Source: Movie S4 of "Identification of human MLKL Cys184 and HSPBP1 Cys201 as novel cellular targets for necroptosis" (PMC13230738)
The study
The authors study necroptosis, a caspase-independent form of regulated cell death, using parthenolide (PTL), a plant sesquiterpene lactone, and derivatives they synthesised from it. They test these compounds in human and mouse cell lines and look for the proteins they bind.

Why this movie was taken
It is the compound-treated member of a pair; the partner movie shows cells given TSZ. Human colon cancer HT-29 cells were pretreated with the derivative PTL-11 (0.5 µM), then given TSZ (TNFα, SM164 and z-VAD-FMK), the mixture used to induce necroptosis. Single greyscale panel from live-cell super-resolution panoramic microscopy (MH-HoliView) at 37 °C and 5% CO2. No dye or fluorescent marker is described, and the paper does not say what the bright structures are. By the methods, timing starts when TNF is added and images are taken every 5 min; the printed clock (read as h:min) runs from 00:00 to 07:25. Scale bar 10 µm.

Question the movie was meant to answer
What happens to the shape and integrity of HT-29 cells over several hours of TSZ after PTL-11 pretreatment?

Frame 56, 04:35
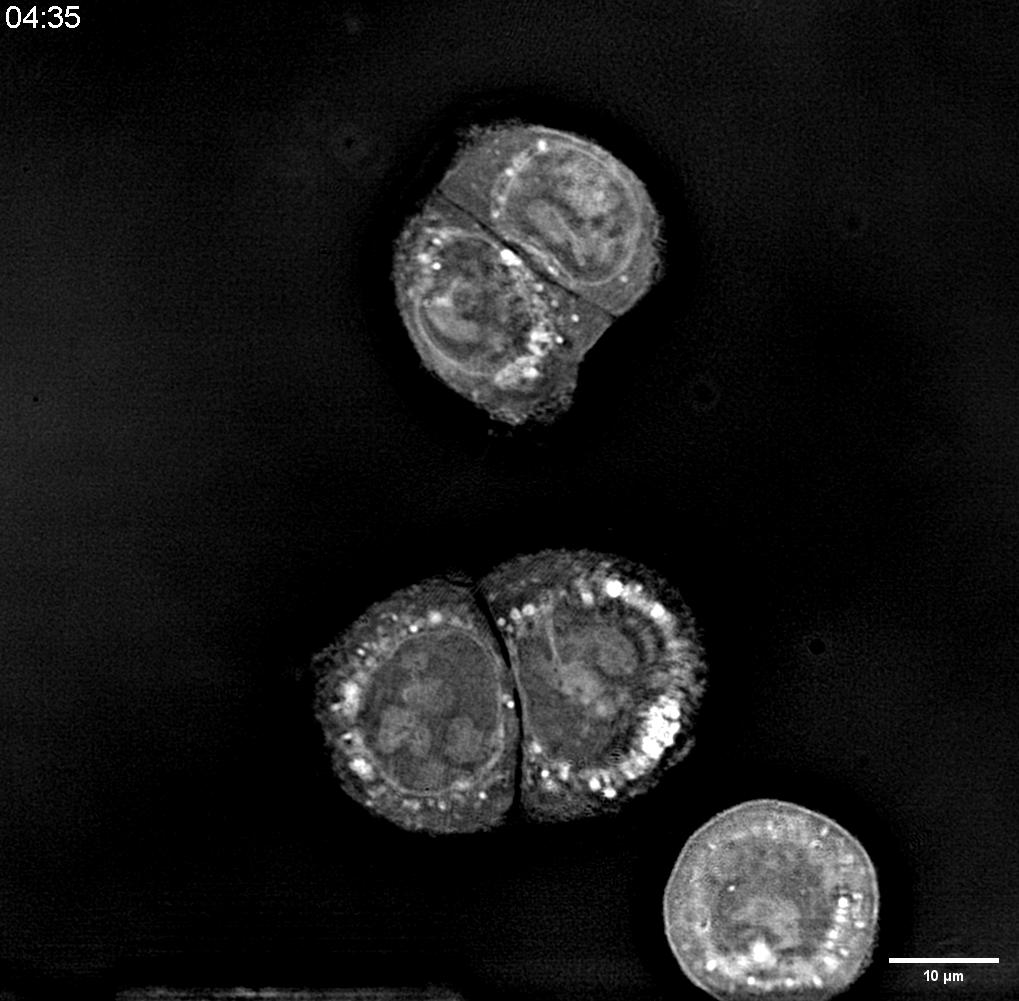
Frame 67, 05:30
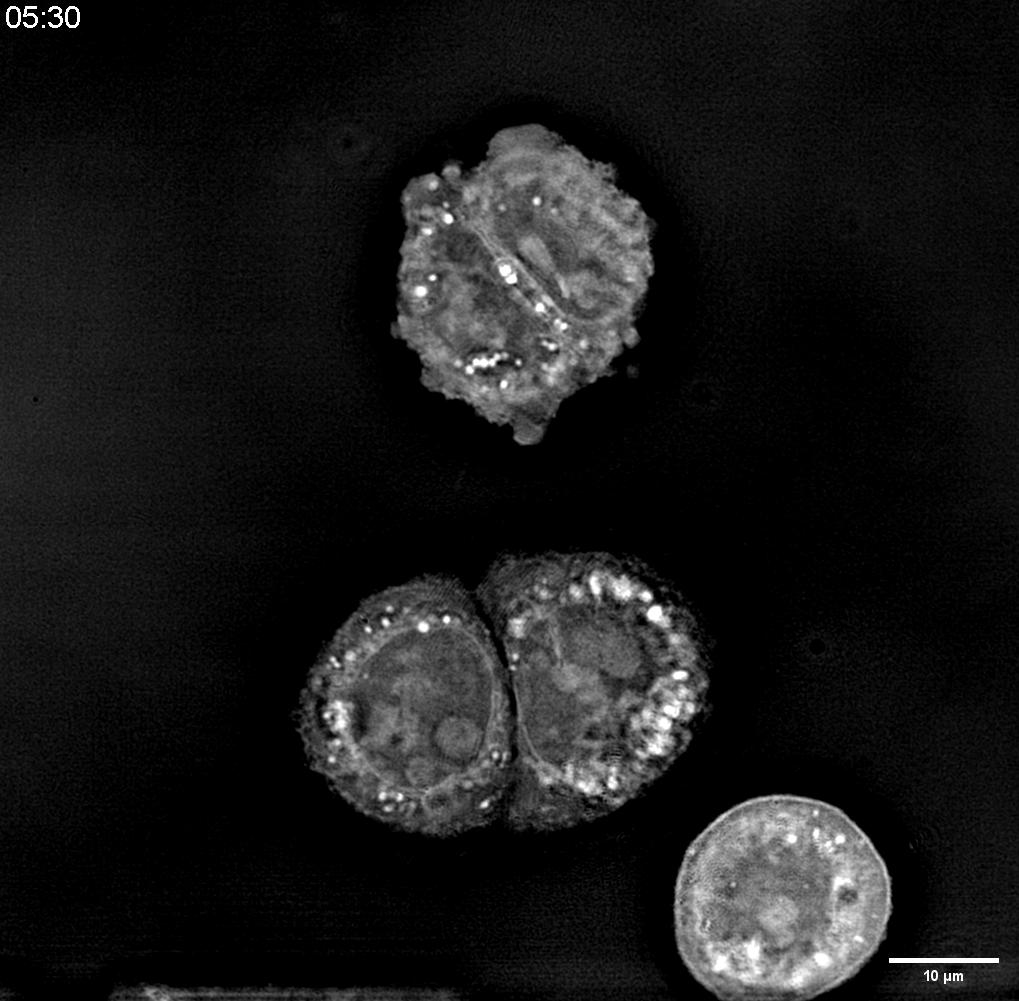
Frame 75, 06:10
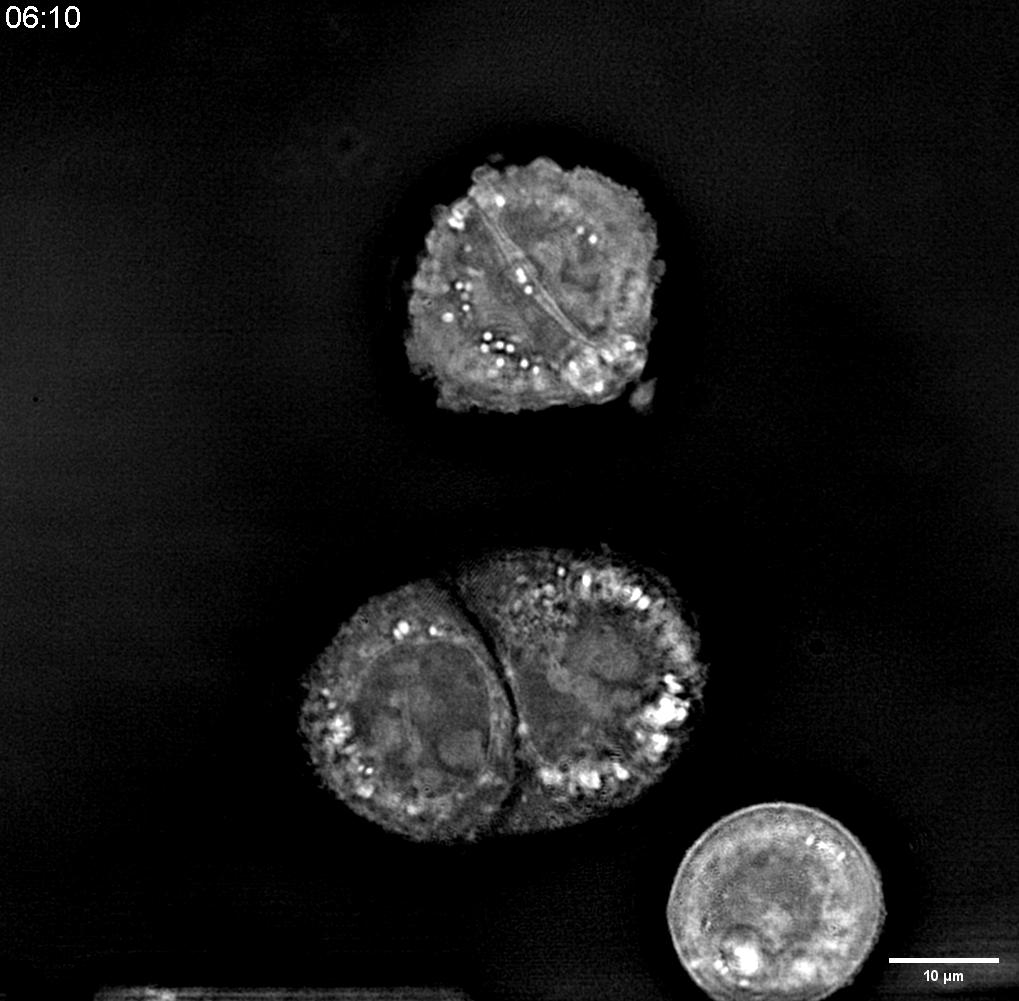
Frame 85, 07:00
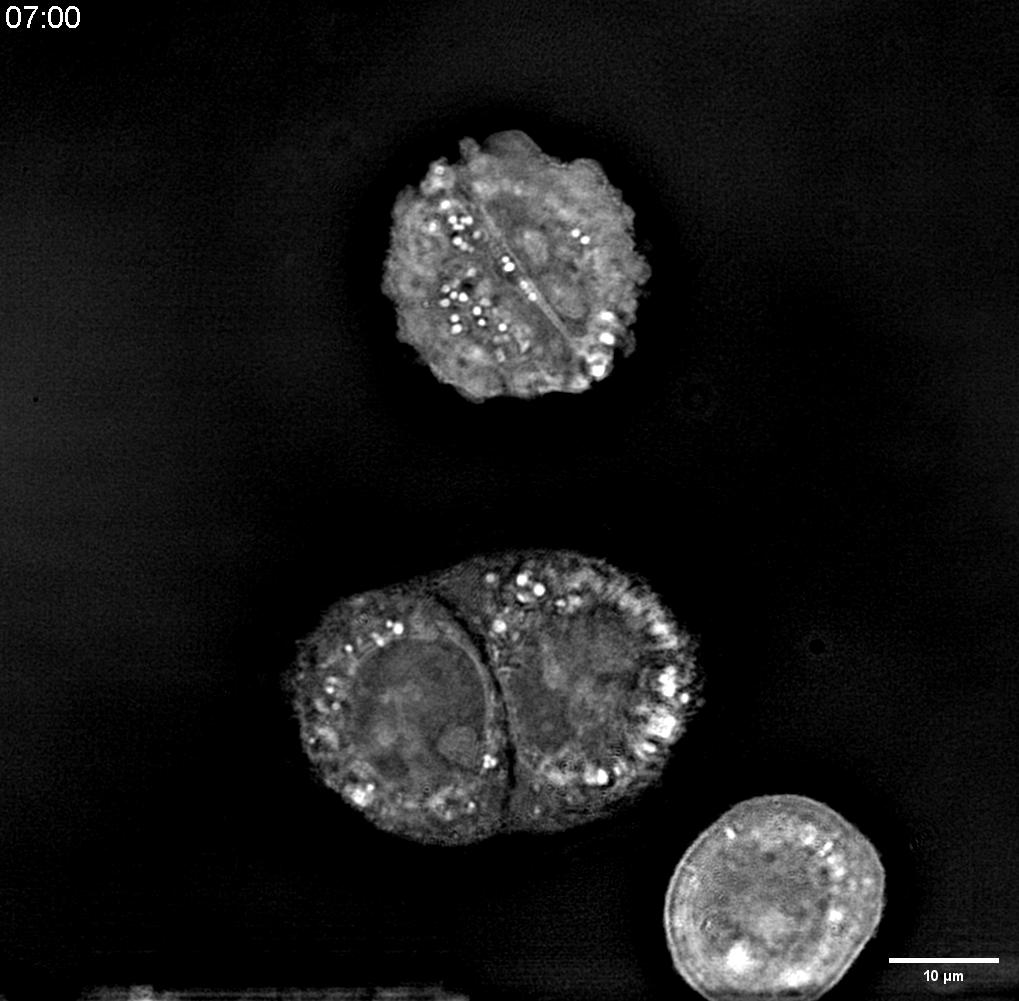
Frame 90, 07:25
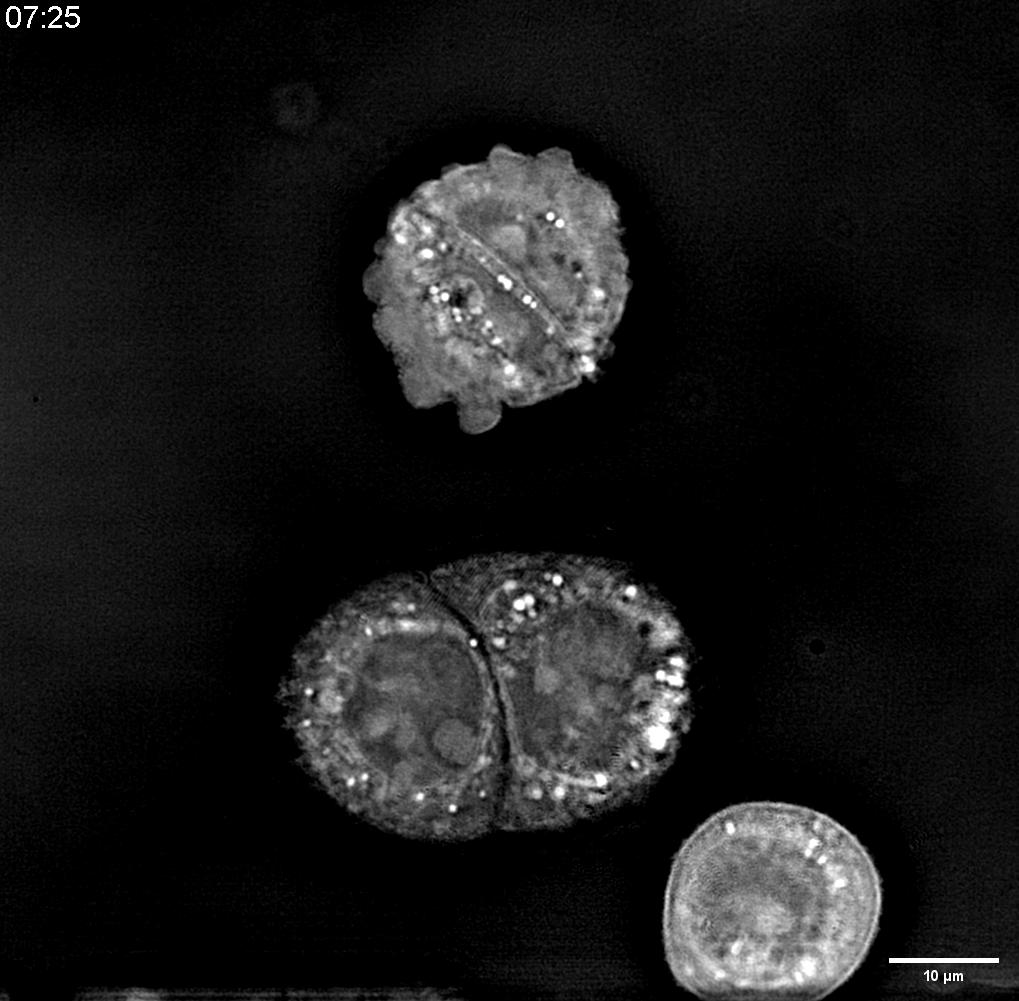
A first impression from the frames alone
About two hours of repeated blebbing in cells that grow denser and slightly smaller, without lysis. Seen: blebs cover the pair from 05:20, partly retract, return, and are still active at 07:25. From 05:30 to 06:10 the section gets denser and smaller, and no pale ballooning or emptying follows. Known: lytic necroptosis usually brings swelling and loss of contents, whereas blebbing with condensation is more typical of high contractility or apoptosis-like states, and z-VAD should limit caspases. Inference: this may be sublytic MLKL damage held in check by repair, or a different contractile stress exposed when lysis is blocked. The two have different implications for what PTL-11 does.

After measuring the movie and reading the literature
Rescued daughter cells bleb for two hours
In a movie of five drug-protected cells, one pair of sister cells began to bubble at its surface at about 05:20 and was still bubbling, unburst, when the movie ended two hours later; what drives this was not tested.

What was not tested comes first: no dye, MLKL or caspase readout, no PTL-11-only movie, no second PTL-11 movie and no frames after 07:25. Cause is therefore unknown, and everything rests on one sister pair, 2 of 5 cells.

What is seen. A cell given PTL-11 and TSZ divides at 01:25-01:30. Its daughters bleb briefly, as dividing cells do, then smooth out and spread against each other for over three hours. Around 05:20 the pair rounds and blebs appear all round its margin, coming and going until the last frame. Protrusions average 1.7 just before, 6 at frame 65 and 3.0 afterwards, with at least 2 in 21 of 26 frames; successive outlines decorrelate (0.60 to 0.21) while a neighbour stays above 0.9. That correlation alone is not bleb-specific: a smooth mitotic cell also gave 0.28. Grey level rises 25%, but area falls only 4% and is almost restored at the end. Nothing empties. "Blebbing and denser, without lysis so far" holds; "smaller" barely does. The other three cells do not visibly bleb in this window.

What it may mean. Repair-limited MLKL damage is possible but has no specific support. PTL-11 leaves MLKL phosphorylated but lowers its oligomeric, detergent-phase form (Fig. 7C,D,H).

In S1, without inhibitor, one similar pair blebs for about 10-15 min, rounds up and bursts about 1 h 45 min and 2 h 50 min later. One S3 cell bulges before lysis. The PTL-11 pair is followed for 2 h 05 min, beyond one of those lags but short of the other, so lack of lysis is only partly informative. A late or stalled pre-lytic stage is my leading guess (about 35%). Against it, most S1 and S3 cells round without obvious blebs, and two hours is far longer than S1's episode.

Stress unrelated to necroptosis is nearly as likely (about 33%). The bottom-right cell blebs at clock 00:00, when TNF timing starts, largely stops by 01:20 and survives. Early apoptosis-like death (about 15%) is not excluded.

Source and literature. The searched text and legends say cells remain intact and maintain morphology, and do not mention blebbing. Supplementary Fig. 5A, which shows this experiment, could not be displayed. The nearest paper opened, PMC7305196, shows phosphorylated MLKL without lysis in HT29 cells; its returned passages describe no blebbing in rescued cells. What remains is one pair that bleb for over two hours, a caution about "maintain their morphology" rather than a mechanism.

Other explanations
A. Stress not due to necroptotic signalling: recent division, loss of adhesion, light, or PTL-11 itself (about 33%, nearly level). For: only the pair born in the movie does it (2 of 5 cells); the bottom-right cell blebs already at 00:00, when TNF timing starts, stops by about 01:15-01:20 apart from a slight recurrence near 01:50, and survives. Against: daughters are mostly smooth and spreading from 01:55 to about 05:00, so it is not residual cytokinetic blebbing. No PTL-11-only or untreated movie to test it.
B. Sublytic MLKL damage with repair (about 12%), the first reader's idea. For: phospho-MLKL persists with PTL-11; reversible pre-lytic membrane changes are known. Against: PTL-11 lowers oligomerised and detergent-phase pMLKL (Fig. 7H); known shed bodies are 0.2-0.8 um, these are larger and attached; no pale swelling. Not excluded.
C. Early apoptosis-like death despite z-VAD (about 15%). For: blebs with densification; PTL did not protect from TS or TC death (Fig. 1M,N; PTL, not PTL-11). Against: no nuclear fragmentation or apoptotic bodies seen by 07:25; z-VAD present. No caspase readout.
D. Imaging artefact (about 5%). Against: stable neighbour. Section-height change may explain part of the brightening.

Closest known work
Nearest opened: PMC7305196 (selected passages): HT29 cells under TNF, Smac mimetic and caspase inhibitor; lysis needs a threshold of membrane pMLKL, NSA blocks lysis while MLKL stays phosphorylated. Same: cell line, stimulus class, blocked lysis with active upstream signalling. Differs: the passages returned describe no blebbing in rescued cells. Left as new: one pair blebbing for over 2 h under a Cys184 ligand.
PMC6551822 (opened): PS exposure and 0.2-0.8 um bodies before permeabilisation, cells not yet committed, NSA blocks PS exposure; U937, small shed vesicles, not sustained blebs.
PMC8976052 (opened): NSA protects downstream of MLKL activation; necroptotic morphology scored as swelling; no sustained blebbing in passages read.
PMC9622947 (search abstract only): ESCRT-III at membrane bubbles delays death. PMC3979133 (search abstract only): parthenolide lowers detyrosinated tubulin and microtentacles; a lead for a direct cytoskeletal effect. The primary ESCRT-III/MLKL paper could not be opened (my guessed id was not in the collection).

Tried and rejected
Global focus, drift or splice artefact: rejected, neighbour outline correlation 0.91-0.94. Residual cytokinetic blebbing: rejected, it fades by about 01:40 and over three largely smooth hours follow. Outline correlation as a bleb-specific measure: rejected, a smooth mitotic cell gives 0.28 and it does not separate movies. Automatic bleb count between movies: rejected, S2 scores a median of 5 without visible blebs. Couplet traces: rejected, mask splits. "Clearly smaller": narrowed, -4% on average and -1% at the last frame. A check opened an unrelated paper and was ignored.

